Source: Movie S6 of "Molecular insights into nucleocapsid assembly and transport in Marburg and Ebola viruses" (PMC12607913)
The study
The authors express viral proteins from plasmids in cultured human liver-derived Huh-7 cells, without infectious virus in this type of experiment, and use live-cell fluorescence imaging to ask which proteins are needed to build nucleocapsid-like structures and how these behave in the cell. They also swap single proteins between Marburg virus (MARV) and Ebola virus (EBOV).

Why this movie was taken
It is one of the protein-swap tests. The cells received plasmids for EBOV NP, VP35 and VP24, plus VP30 from MARV fused to green fluorescent protein (MARV-VP30-GFP) in place of the EBOV VP30. The single channel, shown in grey, is the GFP signal, so it reports only where MARV VP30 is; the other proteins are unlabelled. No drug treatment is stated. Imaging of this kind began 20 h after transfection; the matching figure legend gives one image every 3 s for 3 min, but the movie has 90 frames and no clock, so its exact interval is unsure. No scale bar is visible in the frames supplied.

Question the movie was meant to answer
When MARV VP30-GFP is expressed with the EBOV proteins, how is the GFP signal distributed in the cell, and does any of it move, and if so how?

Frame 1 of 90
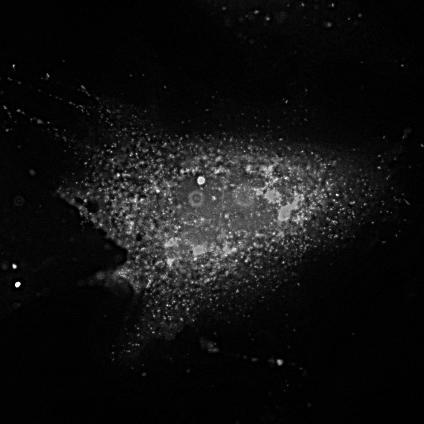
This is a Huh-7 cell making Ebola NP, VP35 and VP24, the set that in earlier work suffices to build nucleocapsid-like structures. NP polymerises into a helix, around RNA in infection, and VP35 and VP24 help condense it into a rigid rod. VP30, a transcription factor in infection, binds NP and rides along. In infected cells, nucleocapsids form in or near inclusion bodies and then travel on actin, driven by filament polymerisation, to budding sites. Here the only visible protein is MARV VP30-GFP, so the swap asks whether Marburg VP30 can still dock on an Ebola assembly and be carried with it.

At the start, VP30 occupies several pools. Irregular dense patches beside the smoother central region, probably the nucleus, look like inclusions where VP30 has probably gathered with NP. Countless small puncta, a few slightly elongated, fill the cytoplasm, and some line up along thin extensions at the cell margin. A weaker haze over the centre suggests unbound VP30, in or around the nucleus. The puncta could be nucleocapsid-like structures, but small VP30 clusters or GFP in vesicles would look similar. One still frame cannot show transport; long, directed paths by individual puncta would favour VP30 riding on nucleocapsid-like structures, whereas local jitter would not.

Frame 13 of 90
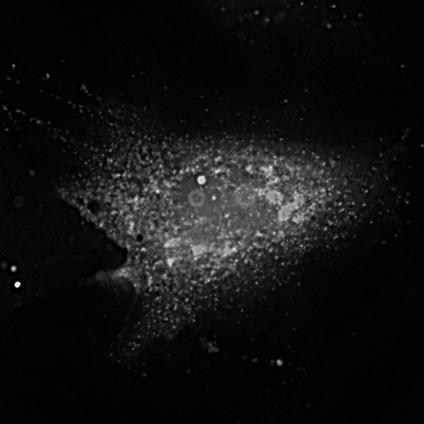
MARV VP30 sits in two pools that behave differently over this interval. The dense patches beside the probable nucleus keep their outline and position, as expected if they are inclusions held together by NP. VP30 could still be exchanging in and out of them, which a steady brightness cannot exclude. In the thinner cytoplasm near the cell margin the particles can be followed from one frame to the next: most wander locally, by a small fraction of the gap to their nearest neighbour per frame. A few do more. One near the tapered end of the cell moves steadily along the margin for about two particle spacings and then stops, and a faint, isolated one just outside the lower margin creeps along it. Such short directed runs could be actin-driven, but are too short to prove it. In other MARV VP30-GFP work, most detected signals were VP30 moving randomly without nucleocapsid-like structures [PMC6923871].

The puncta strung along the thin extensions barely shift. Those VP30 particles are probably tethered there, perhaps held at membrane or left on retraction fibres, so their alignment alone does not show transport along a track. The puncta also look softer now, but a slight focus or compression change could explain that, so it is not evidence that particles disassemble.

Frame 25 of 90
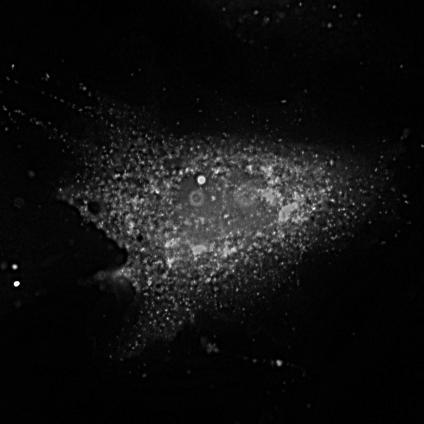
The same split persists: VP30-bearing particles in the cytoplasm keep shifting while the inclusions stay put. The larger inclusion toward the tapered end of the cell and the one below the probable nucleus hold their positions with only small changes in texture. The smaller neighbour of the first becomes more ragged at its edge, with granules around it; VP30 particles passing over it, remodelling or focus could each do this, so it does not show shedding. The puncta on the thin extensions also stay nearly fixed. These act as internal references, so the changing pattern elsewhere is real particle movement, not drift of the whole cell.

Movement is not uniform. The faint particle outside the lower margin finishes its slow run and then sits almost still, a run followed by a pause and not steady diffusion. Most others only wander around their starting places. In infected cells, actin-driven nucleocapsids travel at roughly 100 to 400 nm per second [PMC9333320]; without a scale or a sure interval, this particle's speed cannot be compared with that. Nor does the movement show that MARV VP30 is riding Ebola nucleocapsid-like structures, since diffusing clusters or vesicles could produce most of it.

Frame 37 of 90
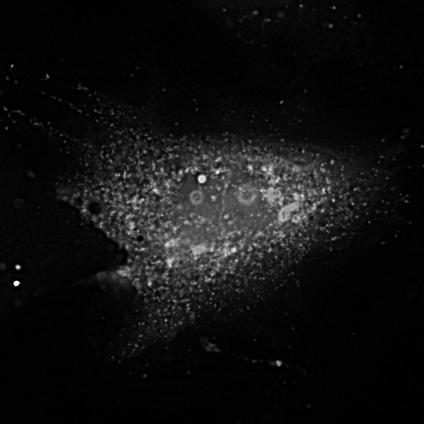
VP30 keeps its two-pool arrangement, and the inclusions stay in place, but the group toward the tapered end of the cell is not unchanged. A small hollow, rounded body becomes visible against the side of the larger inclusion, and the smaller inclusion stays ragged with granules at its edge. VP30 around a vesicle, or local rearrangement of the inclusion, could give the hollow body; it could also be an existing structure coming into focus. The small particles in the cytoplasm continue to shift. A few near the lower cell margin look like short streaks late in this interval. They could be rod-like assemblies or particles moving during the exposure, but none makes a long run.

Inside the probable nuclear region, one of two ring-like structures, the fainter one, becomes clearer, while the other ring and a thin, beaded line keep much the same contrast as before. A faint link also appears between the clear ring and the very bright round body at the nuclear margin. The line may be a fold in the nuclear envelope or the border between two closely apposed nuclei, and the rings may be nucleolar rims or vesicles above or below the nucleus. A slight focus change could reveal the second ring, so it does not show VP30 being recruited.

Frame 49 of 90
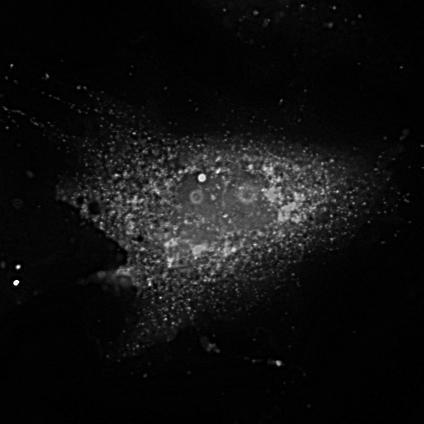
VP30 stays divided between the same inclusions and the moving cytoplasmic particles, and one particle now starts a directed run. It lies at the cell margin near the base of the thin extensions and moves steadily along the margin, away from them, covering more than one particle spacing, while its neighbours stay close to where they were. That behaviour fits transport along or by the cytoskeleton better than free diffusion, but the particle's identity is unknown.

The patches beside the probable nucleus keep their places. The larger inclusion toward the tapered end of the cell loses its solid outline: a gap opens between its body and the small hollow one beside it, leaving an arch. Local rearrangement of VP30 or a change of focal level could explain this, and no fragments can be seen leaving. The short streaks near the lower margin are no longer there, so they were probably mobile particles or ones that left the focal plane, not fixed rods. Many cytoplasmic puncta look slightly stretched, but a shift during exposure could do this.

The two rings persist on either side of the thin line, and all three barely move. That stability weakens the idea of freely moving vesicles and fits nucleolar rims in two apposed nuclei or in one folded nucleus, though no nuclear marker confirms it.

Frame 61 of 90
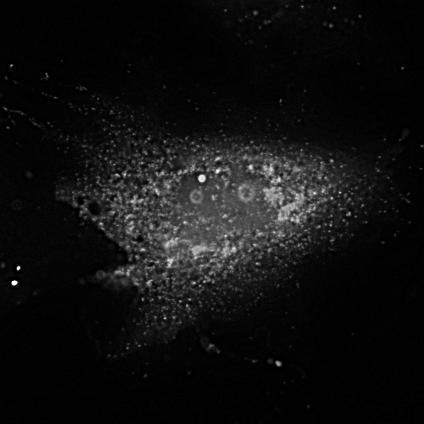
VP30 remains split between stationary inclusions and mobile particles, and the run that began along the cell margin is completed. The particle continues away from the base of the thin extensions, about four particle spacings in all over some 20 frames, without turning back. It is the clearest directed movement so far and fits cytoskeletal transport, though a vesicle containing GFP could move in the same way. Most other particles only wander locally, so such a run is the exception.

The inclusions beside the probable nucleus keep their places and remodelled outlines. Small particles within the nuclear outline also change position slightly, so some probably lie in the thin cytoplasm above or below the nucleus rather than inside it. Brief stretching affects many particles in the same direction and then eases, so it is probably an imaging effect and not rod formation or coordinated transport.

The two rings stay in place, and the initially fainter one becomes sharper, still consistent with nucleolar rims. The beaded line between them stays in the same position with little change in contrast, which favours a fixed structure, such as a nuclear fold or border, over a chance row of moving particles.

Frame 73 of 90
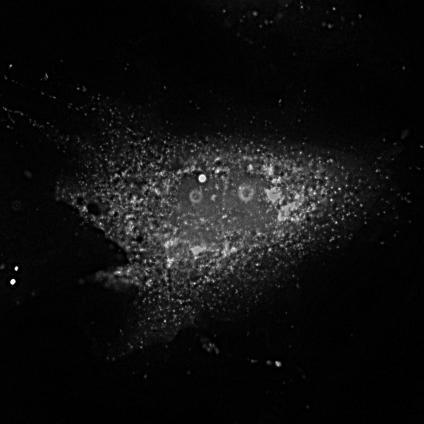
The cell keeps VP30 in its two pools with no visible net exchange: the inclusions hold their places beside the probable nucleus while the cytoplasmic particles continue to shift around them. The smaller inclusion toward the tapered end of the cell becomes compact and sharply bounded again by the end, but particles across the cell sharpen too, so this may be focus and not VP30 condensing. A very bright, round body at the upper nuclear margin also stays put. It could be a compact VP30 aggregate or a vesicle filled with GFP, but it does not behave like a transported nucleocapsid. A thin stem runs from the nearer ring toward this body and is clearer now, so the two may be parts of one structure. The beaded line between the rings remains where it was.

A blunt lobe of the opposite cell margin, blurred earlier, resolves into separate VP30 puncta. Particles may have entered it, or it may have flattened into the focal plane; the movie does not separate these.

VP30 particles are still mobile, mostly over short distances. No clear long run was found in this interval, so Ebola nucleocapsid-like transport carrying Marburg VP30 remains unproven.

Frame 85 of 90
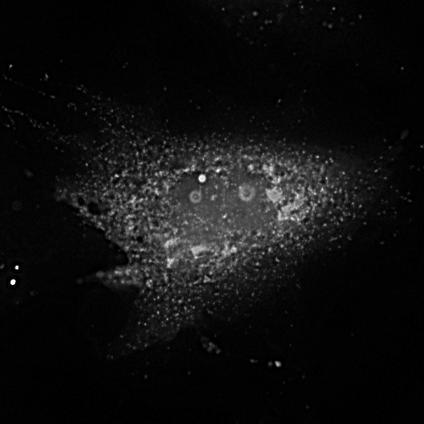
VP30 is still divided between inclusions that hold their places and a mobile cytoplasmic population, but a small group of particles gathers. Below the lower inclusion, a loose cluster of separate puncta draws together into one compact, angular patch. This could be VP30 assemblies clustering or fusing, as small inclusions may do, although a focus change could merge neighbouring spots too. Nothing suggests net release from the larger inclusions.

Mobility differs among the particles: over the lower nuclear region, one bright punctum stays almost fixed while fainter ones beside it rearrange, briefly forming a loose row. The fixed one may be tethered to the nuclear envelope or cytoskeleton. The row does not advance as a unit, so it is not evidence of movement along a track. The blunt margin lobe keeps its sharp puncta.

The stem on one ring still points toward the bright round body, and both rings look slightly smaller and brighter than early in the movie. A stem does not fit a simple nucleolar rim; an envelope fold reaching into the nucleus, perhaps to a nucleolus, is another possibility. A slow change of focal level through curved structures would make rings shrink without any biology. No clear long run was found here, so whether MARV VP30 rides actively transported EBOV nucleocapsid-like structures remains unresolved.

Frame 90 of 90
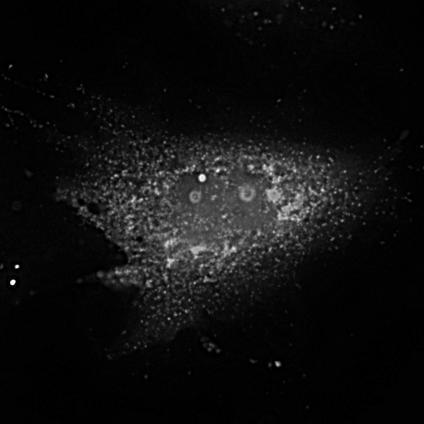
VP30 ends the movie in much the same state: inclusions that hold their places beside the probable nucleus, a faint diffuse pool, and many small cytoplasmic particles. Between successive frames most of these particles stay recognisable, shifting by well under a tenth of the distance to their nearest neighbour, so the reshuffling over longer intervals builds up from small steps. Most of the VP30 particles therefore wander locally, as clusters that diffuse slowly or are partly held would, and are not carried far in one direction. Those in the thin cytoplasm near the margin move most; the bright punctum over the lower nuclear region and the small angular patch below the lower inclusion stay put. The rings and the stem of one of them also persist.

MARV VP30 is thus compatible with inclusion-like and mobile particulate pools in this cell. Directed movement was rare and short, and nothing identifies the moving particles as Ebola nucleocapsid-like structures. Labelled NP or VP24, an actin inhibitor and a VP30-only control would test that.

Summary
The cell makes EBOV NP, VP35 and VP24, which in earlier work build nucleocapsid-like structures: NP forms a helix that VP35 and VP24 help condense. VP30 binds NP and can ride along; MARV VP30 also binds the EBOV NP peptide in vitro, but more weakly than ebolavirus VP30s do [PMC5068707]. In infected cells, actin polymerisation then moves nucleocapsids. Only MARV VP30-GFP is visible here.

At frame 1, VP30 already occupies dense patches beside the probable nucleus, countless cytoplasmic puncta and a faint central haze. The patches, probably NP-containing inclusions, keep their places through frame 90. The two toward the tapered end of the cell change outline from about frames 17–49: one turns ragged, then compact again by frame 73, and the other changes from a block to an arch; remodelling and focus are both possible. A loose group of puncta below the lower inclusion draws into one patch at frames 73–86. Cytoplasmic particles shift by small steps, most at the thin margin, while many on the thin extensions move least.

No net transfer between pools is visible. The movie covers about 4.5 min at 3 s per frame, or 3 min at 2 s, so times remain approximate. Assembly preceded imaging; this is largely a steady state.

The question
The movie answers most of this. Distribution is clear: MARV VP30-GFP occupies perinuclear inclusion-like patches, many small cytoplasmic puncta and a weak diffuse pool (frames 1, 49 and 90). Some of it moves. Most particles wander locally, by well under a tenth of their spacing per frame, and can be followed between successive frames. A few make directed runs: about two spacings near the tapered end (frames 3–13), a slow run and pause outside the lower margin (frames 3–25), and the longest, about four spacings along the margin near the base of the extensions (frames 40–60). About 1% of tracked particles made a straight run of more than one and a half spacings within 10 frames, several times more than random steps would give. The same tracking found none in the paper's cytochalasin D-treated MARV cell, and proportionally more in the reverse swap (MARV proteins with EBOV VP30), but labels, frame interval and scale may differ. Crowding breaks tracks, so 1% is only a guide. GFP alone cannot show that the runs are EBOV nucleocapsid-like structures, that actin drives them, or that VP30 binds EBOV NP here. In earlier work with EBOV proteins and VP30-GFP, only about 7% of structures made directed runs beyond 10 µm [PMC7407605].

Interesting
1. Two rings and a beaded line between them persist within the nuclear outline. One ring sharpens between frames 25 and 73, both shrink slightly, and the other has a stem toward a bright round body, faint by frame 31 and clear from about frame 64. They could be nuclear-envelope folds, nucleolar rims or overlying vesicles. Presence is certain; identity is uncertain, and a slow focus change may explain the sharpening and shrinking. Z-stacks with lamin and fibrillarin markers would test this.

2. Particles on the thin extensions move less than those at the cell margin, and about as little as bright spots outside the cell over 12 frames, although the strings slowly rearrange over the whole movie. They may be held at membrane or left on retraction fibres. I am fairly confident of the mobility difference, not the cause. Membrane and actin markers, with particle tracking in sparsely labelled cells, would help.

3. Round spaces lacking VP30 lie near the left cell margin; one is clearer at frames 25–73 than at frame 1. They could be lipid droplets, common in Huh-7 cells, or vacuoles. Exclusion is moderately certain; apparent growth is not, given focus. Neutral-lipid dye and an endolysosomal marker would distinguish them.

